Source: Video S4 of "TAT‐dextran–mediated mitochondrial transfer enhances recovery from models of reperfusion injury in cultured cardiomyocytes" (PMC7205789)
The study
The authors add mitochondria isolated from donor cells to recipient cells in culture, including cells under oxidative stress, and compare this with co-culturing whole donor and recipient cells.

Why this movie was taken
It is the isolated-mitochondria condition in a set of time-lapse movies. Recipients are human uterine endometrial gland-derived mesenchymal cells (EMCs) with GFP-labelled mitochondria (green), damaged beforehand with hydrogen peroxide. DsRed-labelled mitochondria (red), isolated from mesenchymal donor cells (MSCs), are in the medium with DAMPs (danger signals; the paper describes adding mitochondrial DNA). No whole donor cells are described in this condition, and TAT-dextran is not mentioned for it. The blue label is not explained in the text; presumably a nuclear stain. Single panel, widefield fluorescence. The printed clock runs from 0 to 22 h 30 min of a 24 h recording, one frame per 30 min. The printed bar reads 250 µm, but the related figure legend gives 125 µm for its yellow bar, so scale is uncertain.

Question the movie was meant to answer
Over about a day, where do the added red mitochondria go, and what happens to the recipient cells?

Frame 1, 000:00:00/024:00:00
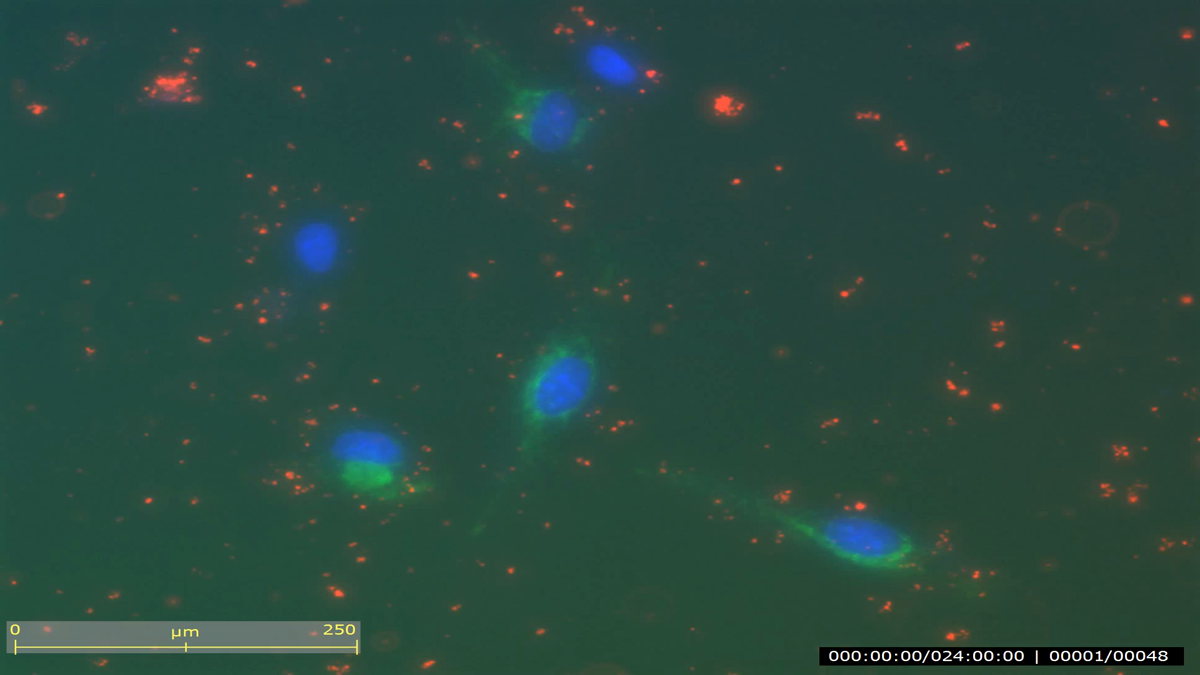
Endometrial mesenchymal cells are adherent and migratory, and their mitochondria normally form a network around the nucleus that extends into the processes. Peroxide damages mitochondrial membranes, proteins and DNA, so these recipients probably start with impaired respiration. The experiment asks whether they can take up donor mitochondria directly from the medium, without whole donor cells or tunnelling nanotubes. In earlier work, cells of this type engulfed isolated mitochondria within 1–2 h, and a macropinocytosis inhibitor largely blocked it (PMC4190914). Peroxide and DAMPs such as mitochondrial DNA, which innate sensors such as TLR9 detect, may alter that uptake. Entry alone would not show rescue, because the cargo could be degraded in lysosomes.

At time zero, most donor mitochondria are still dispersed across the cell-free substrate as DsRed puncta, with a few larger aggregates. Some lie beside or over cells, but widefield imaging cannot separate attachment from uptake. Of six nuclei, four have clear GFP mitochondria. Three of those cells keep perinuclear mitochondria reaching into tapered processes, while the lower-left cell has them packed into a cap beside its nucleus, perhaps from stress or rounding. Two nuclei lack visible GFP; they may belong to unlabelled, weakly expressing or dying cells. The nuclei, implausibly about 50 µm long by the printed bar, favour the 125 µm scale.

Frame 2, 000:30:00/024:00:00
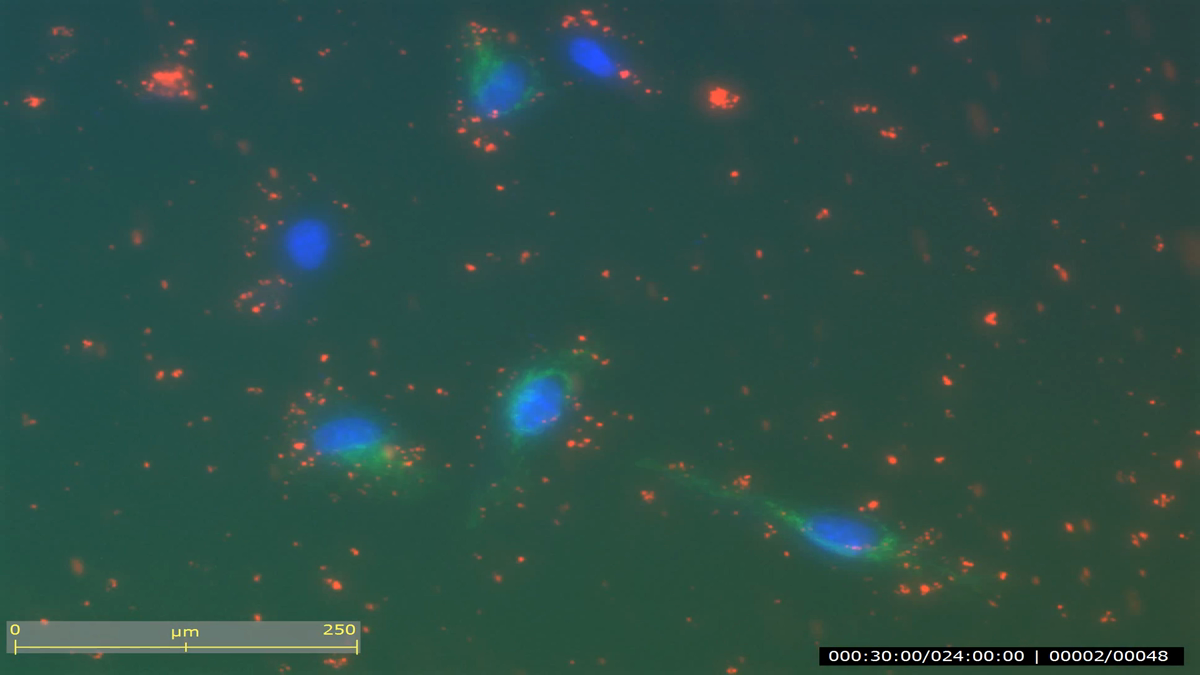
The damaged recipients are still motile, and they are beginning to gather donor mitochondria from around them. The upper GFP-labelled cell has moved its nucleus roughly 20 µm (by the 125 µm scale) toward the side where its process reached out. DsRed puncta now cluster at its rear, while the scattered puncta formerly behind it are largely gone. Probably they stuck to its membrane or trailing cytoplasm and were drawn along as the tail retracted; some may already be inside.

Puncta also lie closer around the central and lower-right cells, including over their nuclei, whereas many in cell-free areas stay dispersed. This favours contact-driven collection over general settling, but does not yet prove uptake.

The lower-left cell's mitochondrial cap has loosened and spread, so it was not a fixed collapse. The upper GFP-negative nucleus moved with puncta along both ends, suggesting a living, unlabelled or weakly expressing cell.

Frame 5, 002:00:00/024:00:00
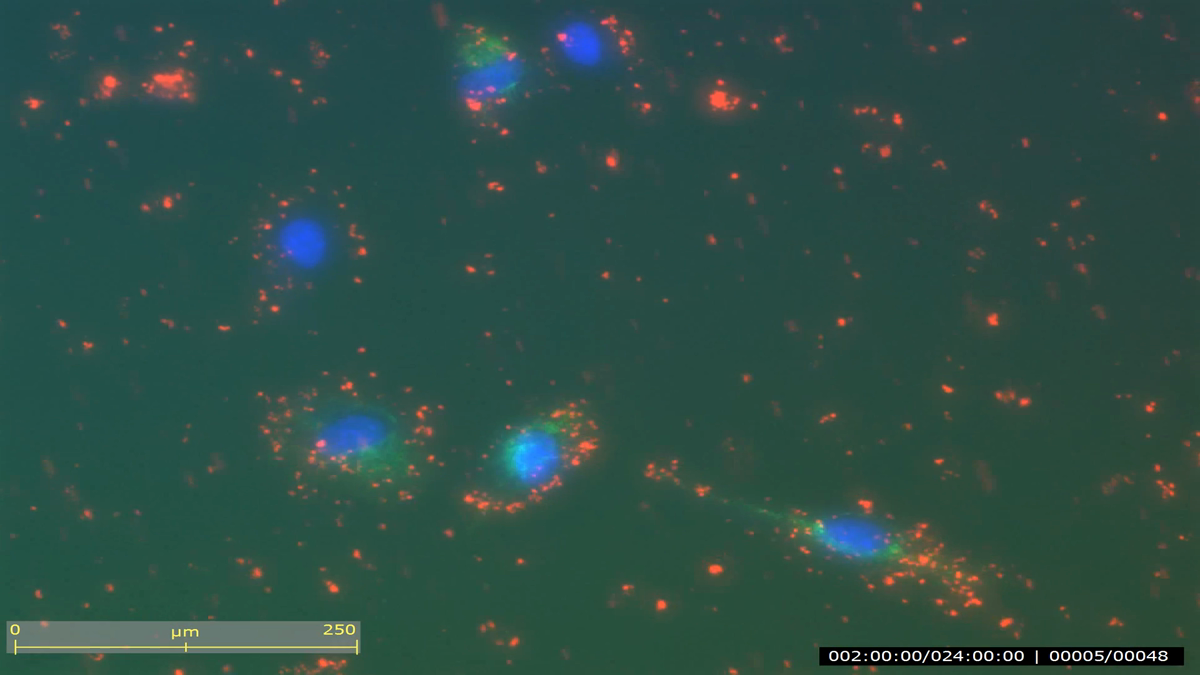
The recipients are now concentrating donor mitochondria at their surfaces or just inside them, mostly toward the cell margins. The central cell shows this best: its nucleus moved nearly 20 µm toward its former lower process, which shortened as the GFP mitochondria drew in brightly around the nucleus. Over the same 90 minutes, loose DsRed puncta near it became dense bands at its two ends. The lower-right cell loads its broader end far more than its thin process, and the lower-left cell, whose nucleus barely moves, gathers a loose ring, so long-distance migration is not required.

Many puncta on bare substrate stay put, supporting collection by contact, although newly arriving aggregates suggest the medium still supplies material. Active membrane edges probably capture puncta, and actin flow may carry them inward. Most DsRed remains outside the perinuclear GFP network, so there is no sign of fusion, and puncta over nuclei could simply lie on the cell surface. A similar halo around the left GFP-negative nucleus suggests it too has spread cytoplasm and collects mitochondria.

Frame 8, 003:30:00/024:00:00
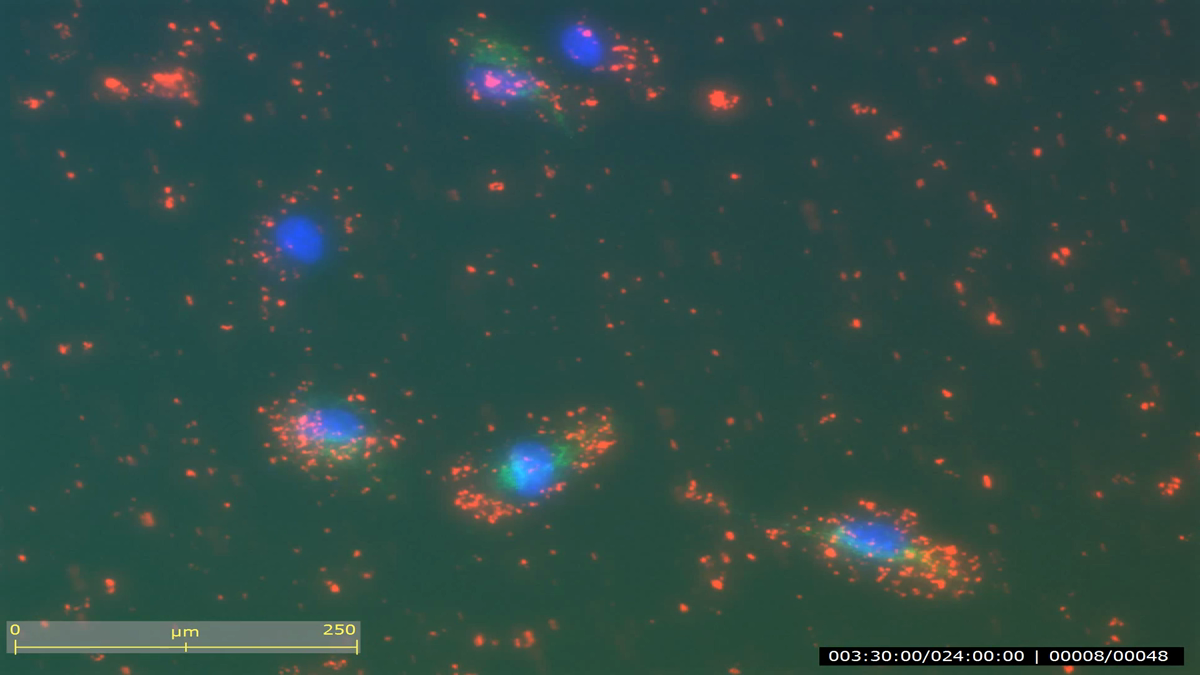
The recipients are now moving donor mitochondria inward from their margins. In the lower-left cell the loose DsRed ring draws in, mainly from the right, and over 90 minutes puncta steadily pile up beside and over the left end of the nucleus, which shifts only about 7 µm (125 µm scale). Retraction of the cell margin could carry surface-bound puncta inward. Gathering at one pole of the nucleus would also fit dynein-driven endosomes heading for the centrosome, so uptake is plausible but unproven.

The central cell instead holds its nucleus in place while its two DsRed bands thicken into patches at its ends, still largely apart from the perinuclear GFP network. The lower-right cell loses its visible long GFP process, and the tip cluster moves about 13 µm toward the body, supporting the earlier idea that retracting tails drag attached puncta. The left GFP-negative cell's halo hardly changes, so collection differs between cells.

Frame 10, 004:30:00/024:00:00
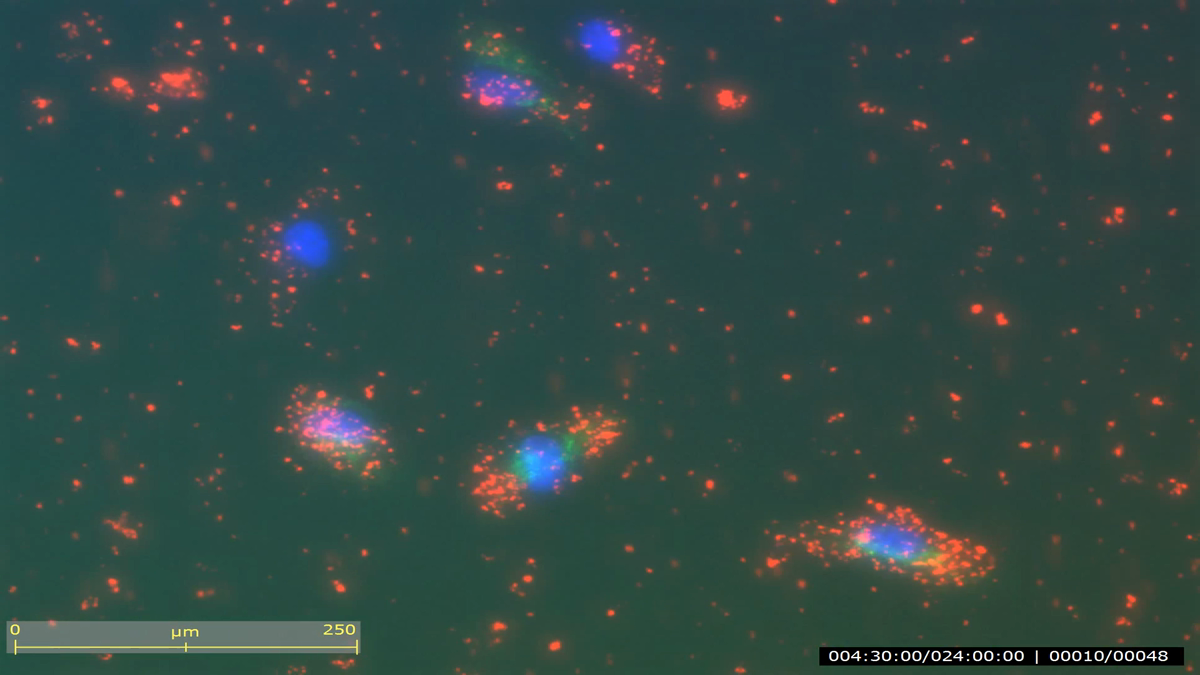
The recipients are pulling captured donor mitochondria toward their centres while barely migrating. The lower-right cell shows it most clearly: the DsRed clusters that lay beyond its thin end move roughly 25 µm toward the body (125 µm scale), mostly in the first half hour, leaving little behind. Its nucleus shifts only about 4 µm relative to the stationary aggregates. That fast, directed sweep fits an actomyosin-driven retraction of a tail too faint in GFP to see, dragging attached puncta with it.

The lower-left cell's DsRed halo contracts further, and puncta now lie over most of the nucleus rather than just its left end. This weakens the case for gathering at a single centrosomal pole; margin retraction or flow over the upper surface explains it as well as endosome transport. In the central cell, the lower DsRed band becomes a compact patch beside the perinuclear GFP mitochondria, but the two remain largely distinct, so uptake is unproven and there is no sign of fusion.

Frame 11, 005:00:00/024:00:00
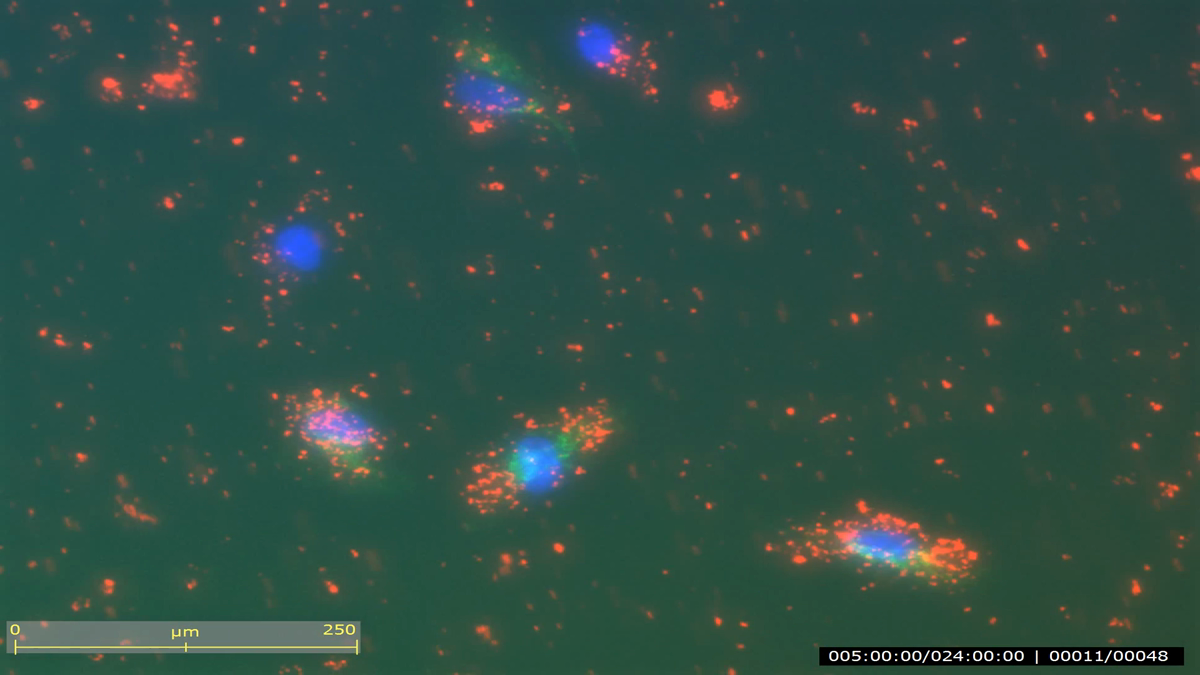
The recipients largely hold their positions and their DsRed loads, but the upper GFP-labelled cell shows that movement toward the cell centre can reverse. Its compact DsRed clump slides off the nucleus to the cell's lower margin, about 9 µm relative to stationary aggregates (125 µm scale), while the nucleus shifts only about 3 µm. Many puncta over the nucleus's upper part also clear, and the GFP mitochondria extend more visibly along the right-hand process, so the cell is probably respreading. Membrane or cortical actin flow could carry a surface-bound clump outward, although vesicle transport could also move internalised cargo. Puncta overlying a nucleus are therefore not necessarily permanently delivered, and the inward movement described earlier is not a one-way rule for all recipients.

The central cell keeps its two DsRed patches beside a separate perinuclear GFP network, and the lower-left halo stays compact. Some DsRed and GFP overlap in the lower-right cell, but widefield projection cannot distinguish uptake or fusion from stacking.

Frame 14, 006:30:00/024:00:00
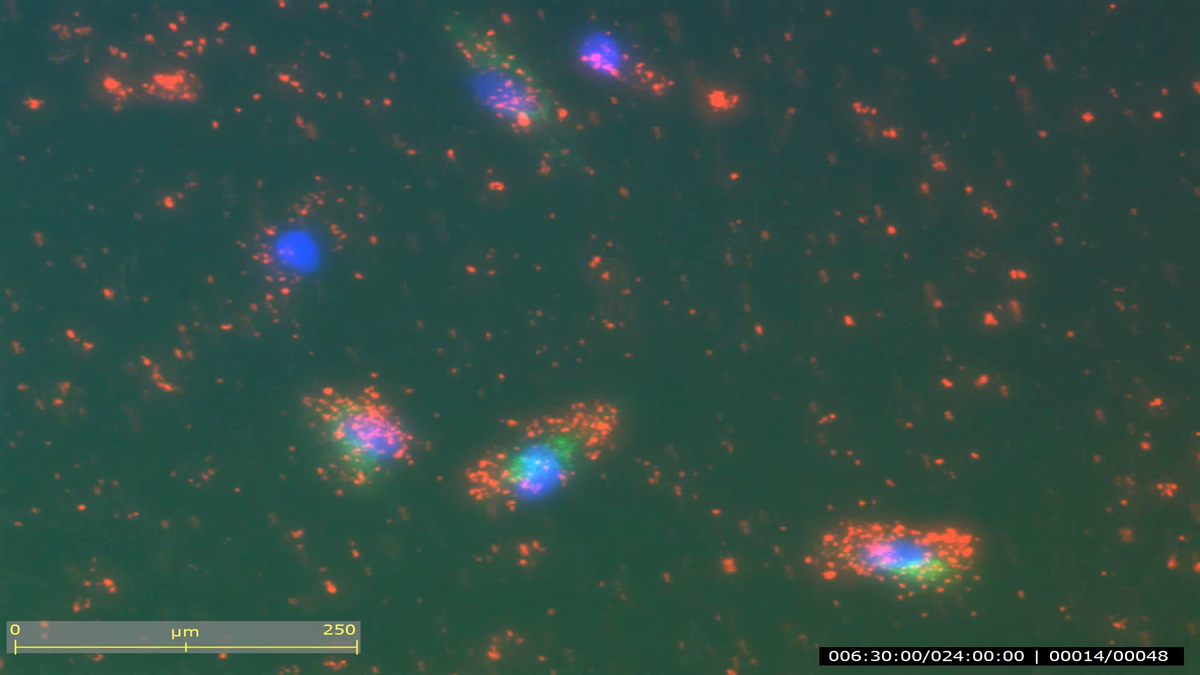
The recipients now carry much of their donor load with them as they move, so these puncta are bound firmly or internalised rather than just resting on the substrate. The lower-left cell shows this best: its nucleus advances about 14 µm (125 µm scale) toward the central cell, the dense DsRed over it travels too, and few puncta stay behind. Its GFP mitochondria now lie mainly behind and below the nucleus.

In the lower-right cell, the trailing DsRed end draws in steadily by about 13 µm while the opposite end holds, and puncta come to lie over the nucleus. This fits slow contraction of the rear, and DsRed still forms a rim largely separate from GFP.

The upper GFP-labelled cell elongates and its nucleus moves about 7 µm. Its clump first swings farther out, then runs along the margin and back to the nuclear edge, so the earlier outward shift was not release. Cortical flow or vesicle transport could do this. The left GFP-negative cell barely changes.

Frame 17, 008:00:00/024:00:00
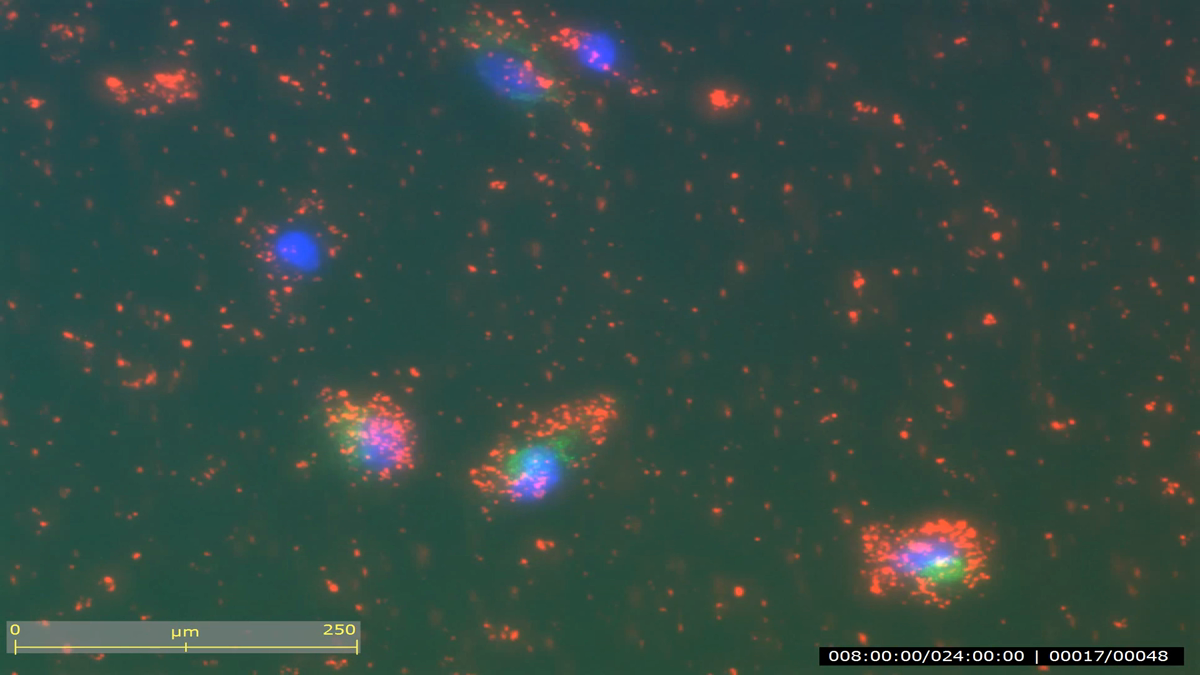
The lower-right recipient completes its rear retraction, becoming shorter and broader while keeping its donor load. Its trailing end advances steadily by about 19 µm and its nucleus by about 12 µm (125 µm scale), but its front gains only about 4 µm. Contraction therefore outpaces front extension, probably through actomyosin. Few DsRed puncta remain in its wake, supporting firm binding or uptake. Its GFP mitochondria gather into a cap beside the nucleus, largely separate from the DsRed rim; the bright overlap there could be stacking. The cap could reflect this shape change or stress, and the lower-left cell's early cap later loosened, so it need not signal death.

At the top, the GFP-labelled cell's nucleus shifts about 8 µm and its clump moves to the side facing the GFP-negative neighbour. That neighbour's puncta also shift from over its nucleus into the narrowing gap, where ownership is unclear; transfer between the cells is not shown.

The central and left GFP-negative cells barely change.

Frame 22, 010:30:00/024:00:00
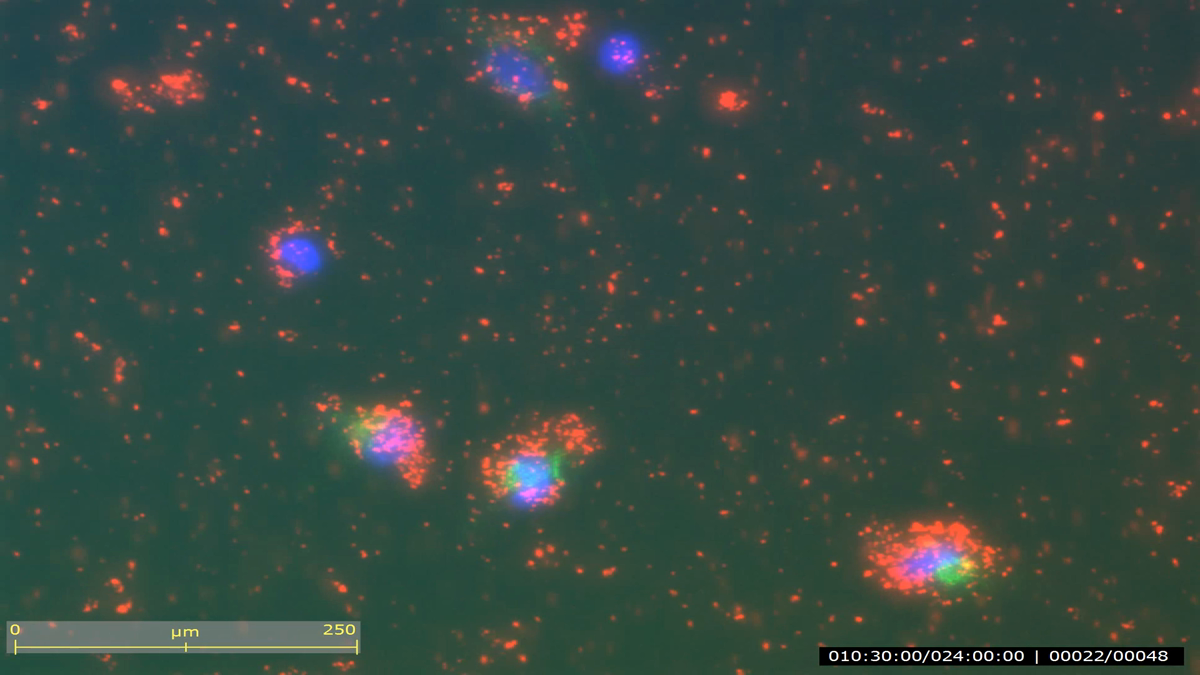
The left GFP-negative cell now joins the inward collection, suggesting that it too is alive. Its loose DsRed halo and lower tail persist for about an hour, then draw into a tight, lopsided collar against a nearly stationary nucleus. Because the puncta converge without the nucleus migrating, margin contraction or inward vesicle transport probably carries them. The nucleus is also about 10% smaller in outline than at 8:00, so the cell may be contracting under stress rather than collecting more actively.

The central cell retracts its upper arm. The DsRed patch there draws in about 15 µm (125 µm scale) and stays largely distinct from the perinuclear GFP mitochondria. The lower-left cell does the opposite on one side: its DsRed extends into a taper about 8 µm beyond the earlier edge, probably tracing a new protrusion, so its load redistributes as its shape changes.

At the top, the GFP-negative nucleus moves about 5 µm away from its neighbour, reopening the gap. Most of the gap puncta stay near the GFP-labelled cell, but their earlier ownership is unresolved, so this does not show transfer. The lower-right cell stays compact, with its GFP cap unchanged.

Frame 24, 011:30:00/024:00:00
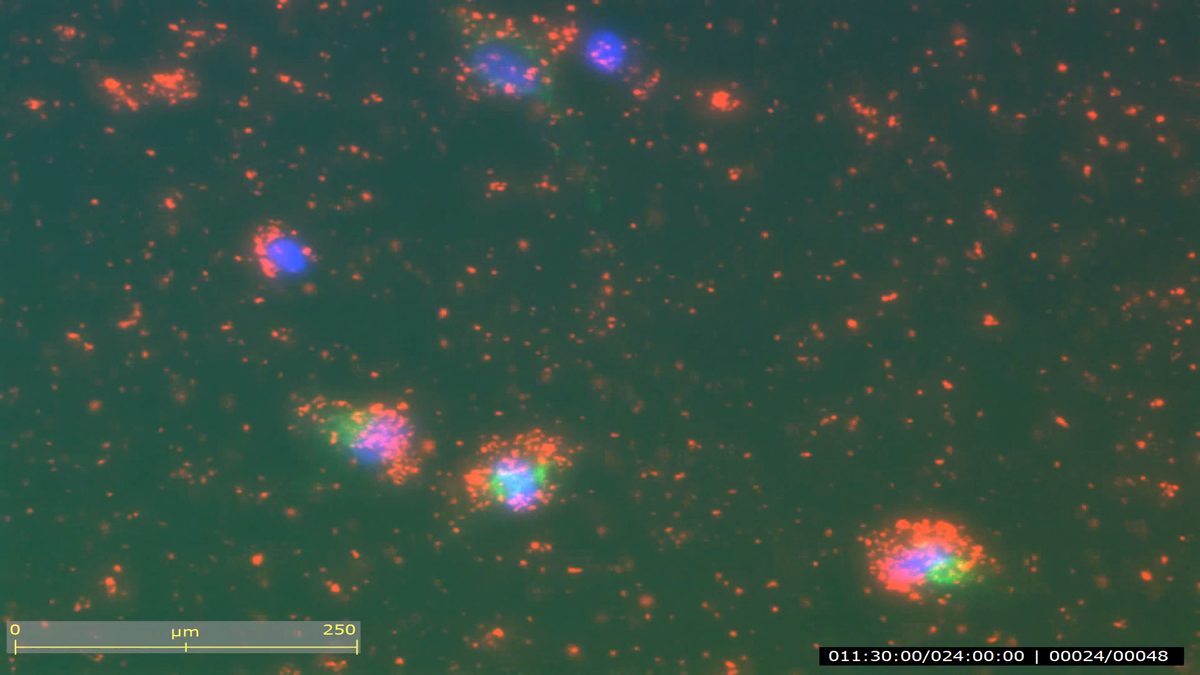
The recipients are mostly reshaping in place, and their donor mitochondria follow the changing margins. The central cell continues to retract its upper arm by about 8 µm (125 µm scale), while its nucleus moves only 2–3 µm. The DsRed there packs into a shorter crescent, and a patch on the opposite side thickens and spreads slightly outward. GFP mitochondria now show on both sides of the nucleus, so the cell is probably rounding up or changing its polarity.

The lower-left cell extends DsRed away from the central cell by about 5 µm, mainly in the first half hour, while its recent lower taper partly withdraws. That projection was therefore short-lived, and the puncta probably track cortical flow or traction.

The left GFP-negative cell's collar and the lower-right cell's DsRed rim both tighten around almost stationary nuclei, so inward gathering continues without migration. GFP and DsRed still occupy largely separate zones, giving no sign of fusion. No recipient visibly dies, but recovery is not shown.

